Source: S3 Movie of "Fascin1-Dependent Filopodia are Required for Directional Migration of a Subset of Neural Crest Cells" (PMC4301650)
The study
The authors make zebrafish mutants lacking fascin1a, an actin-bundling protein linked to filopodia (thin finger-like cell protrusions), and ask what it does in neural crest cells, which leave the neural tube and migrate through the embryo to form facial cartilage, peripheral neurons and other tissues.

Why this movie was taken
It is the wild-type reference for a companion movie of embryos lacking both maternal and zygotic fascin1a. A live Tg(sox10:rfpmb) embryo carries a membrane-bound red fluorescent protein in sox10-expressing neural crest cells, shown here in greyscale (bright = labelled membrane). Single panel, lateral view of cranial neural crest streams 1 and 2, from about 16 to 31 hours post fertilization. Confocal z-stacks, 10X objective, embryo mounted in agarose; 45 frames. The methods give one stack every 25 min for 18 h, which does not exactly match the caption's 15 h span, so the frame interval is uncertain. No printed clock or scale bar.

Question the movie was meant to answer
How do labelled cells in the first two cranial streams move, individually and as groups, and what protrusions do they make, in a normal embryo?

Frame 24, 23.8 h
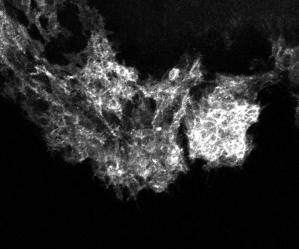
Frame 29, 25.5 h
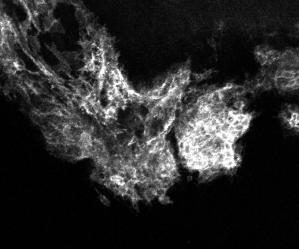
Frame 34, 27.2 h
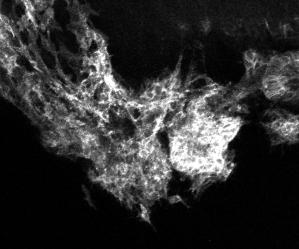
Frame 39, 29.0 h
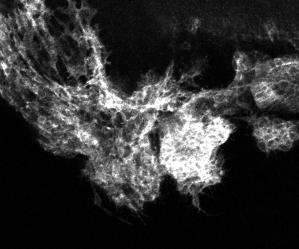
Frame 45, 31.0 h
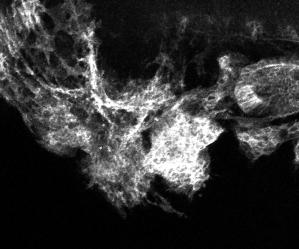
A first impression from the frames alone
A stream 1 leader leaves, meets stream 2's fringe, stays about an hour and returns. Frames: a cell at stream 1's posterior ventral corner detaches (26.6-26.9 h), moves posteriorly as a spindle (27.9 h), branches (28.3 h), hangs from stream 2's fringe (28.6-29.6 h), is free and branched at 30.0 h and lies back near stream 1 by 31.0 h. The outward leg runs against the anterior shift of the surrounding tissue, so it is not drift. Established: crest cells can repolarize on contact and attract one another over short distances. Inference: the cell may have tested and been rejected by a stream of different identity, or been recalled by an attractant from its own stream. The long contact would be unusual for simple contact repulsion.

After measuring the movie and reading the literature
A crest cell visits the neighbouring stream, returns
In one normal zebrafish embryo a single neural crest cell appears to leave the first stream, hang at the edge of the second for four frames (roughly 1 to 2 hours) and reach back to the first; returning crest cells were already described, and only the stop at a neighbouring stream, seen once and without depth information, is new.

Cranial neural crest cells move as separate streams that build different arches. In this wild-type movie one labelled cell appears to visit the neighbouring stream and come back. It is one event: 1 cell, 1 embryo, and 0 of 3 other movies show it, two of which last only an hour. Two tests the claim needs cannot be run: depth, because the frames are projections, and identity, because no cell is individually marked.

What is seen is clear. The cell sits at stream 1's posterior-ventral corner, pulls away at frames 32-34, crosses the gap, hangs from stream 2's lower edge at 38-41, reappears free at 42-43 and has its processes at stream 1's corner by 44-45. It moves 31 px outward against the tissue drift, then 28 px back while stream 1 moves 5.5 px. Connection strength gives the same order, with four frames joined to stream 2, or one to two hours. The body is still in the gap when filming ends.

Is it one cell? Probably, not certainly. The hanging piece exists only while the free cell is missing, and stream 2's edge carries nothing so long in the preceding frames or in 31 frames of the mutant movie. The outside part never jumps. Against this, size and brightness are too variable to prove identity, and at higher magnification in S1 a stream 2 cell hangs from the edge in a similar way by itself. A swap remains possible.

Did it touch? Unknown. The hanging piece stayed in place while the fringe slid about 4 px past it, which speaks against firm attachment and allows a cell at another depth.

Why it turned back is untested. The nearest paper I opened, PMC3272547, states that a crest cell leaving its stream always returns and demonstrates C3a co-attraction. A faint process from stream 1 at frame 41 and the cell's reach to it fit that. The one stray spindle in the mutant movie was not seen to return. Rejection by stream identity has no direct support. What is left as new is only the stop at the second stream.

The source paper does not mention the event in the passages read, and Figs 3, 4, 6, 8 and S10 do not show it. It describes a cell moving away from the stream in mutants; this wild-type movie also has detached cells, this one and at least one at stream 1's anterior edge from frame 25.

Verdict: sequence confirmed, contact and mechanism unproven, a single variant of known behaviour.

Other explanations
1. SWAP (visitor joined stream 2, another fringe cell left), about 0.25. For: the upper part merges with a dim fringe for four frames; brightness overlaps; stream 2's own cell hangs similarly in S1. Against: the outside part persists in place at every frame; no second piece is left at 42-43.
2. DIFFERENT DEPTH, no contact, about 0.4. For: projections; the hanging piece did not travel with the stream. Against: the cell branches and turns its long axis to the fringe at frames 37-38, joined at high intensity, which projection could also give.
3. DRIFT: excluded for the outward leg and for most of the return.
4. REJECTION BY STREAM IDENTITY (Eph/ephrin), about 0.15, untested. An hour or more of apparent contact does not suggest immediate repulsion, but brief repeated touches would be missed.
5. NON-ARCH CREST LINEAGE (pigment or glial precursor), about 0.25, compatible with the main reading. For: sox10 labels these (established knowledge). Against: no marker either way.
6. ARTEFACT, under 0.03: the free cell is unsaturated over consecutive frames; saturated pixels are about 1% of the image.

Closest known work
PMC3272547 (Carmona-Fontaine et al. 2011; opened, passages read) is the nearest: 'when a NC cell departs from its migratory stream, it always returns' (its Fig S1A,B, citing Teddy and Kulesa 2004), with C3a/C3aR co-attraction. Same: leaving and returning. Differs, and all that is left as new: the apparent stop of about 1-2 h at a neighbouring stream before return (1 cell). The passages read do not mention such a stop; its Fig S1 was not seen.
PMC2405773 (avian Eph/ephrin; opened): expression relative to streams; no single-cell excursion in passages returned.
PMC4893160 (leader cells; opened): no match for stray, return or adjacent stream.
PMC7423382 (review; opened): no match for return, stray or rejoin.
PMC6113226 (ephrinB2 and contact inhibition; abstract only): a possible mechanism.
Teddy and Kulesa 2004: not opened, known only through the citation above.

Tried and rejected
Drift as the cause (rejected). Area and intensity as proof of identity (too variable). Fringe brightness to separate stream 2 cells from the visitor (no separation). Simple thresholded components (lose the cell at frames 34, 38-39, 41, so connection strength was used; it recovers the visibly attached and free states). Stream 2's own spikes: not that long in frames 20-33 and 35-37 here or in 31 frames of S4, but S1 shows a hanging stream 2 cell, so this rival is weakened, not removed. The edge measure also rises at frame 44 (23 px), when the visitor is joined to stream 1 at that threshold, so it cannot be used alone. S4 components at frames 3-17 are anterior-edge cells or dim tissue cut off by the threshold, and small round bodies below; none visits stream 2. Same event in S4, S1, S2: not found. Ten literature searches gave no direct match.

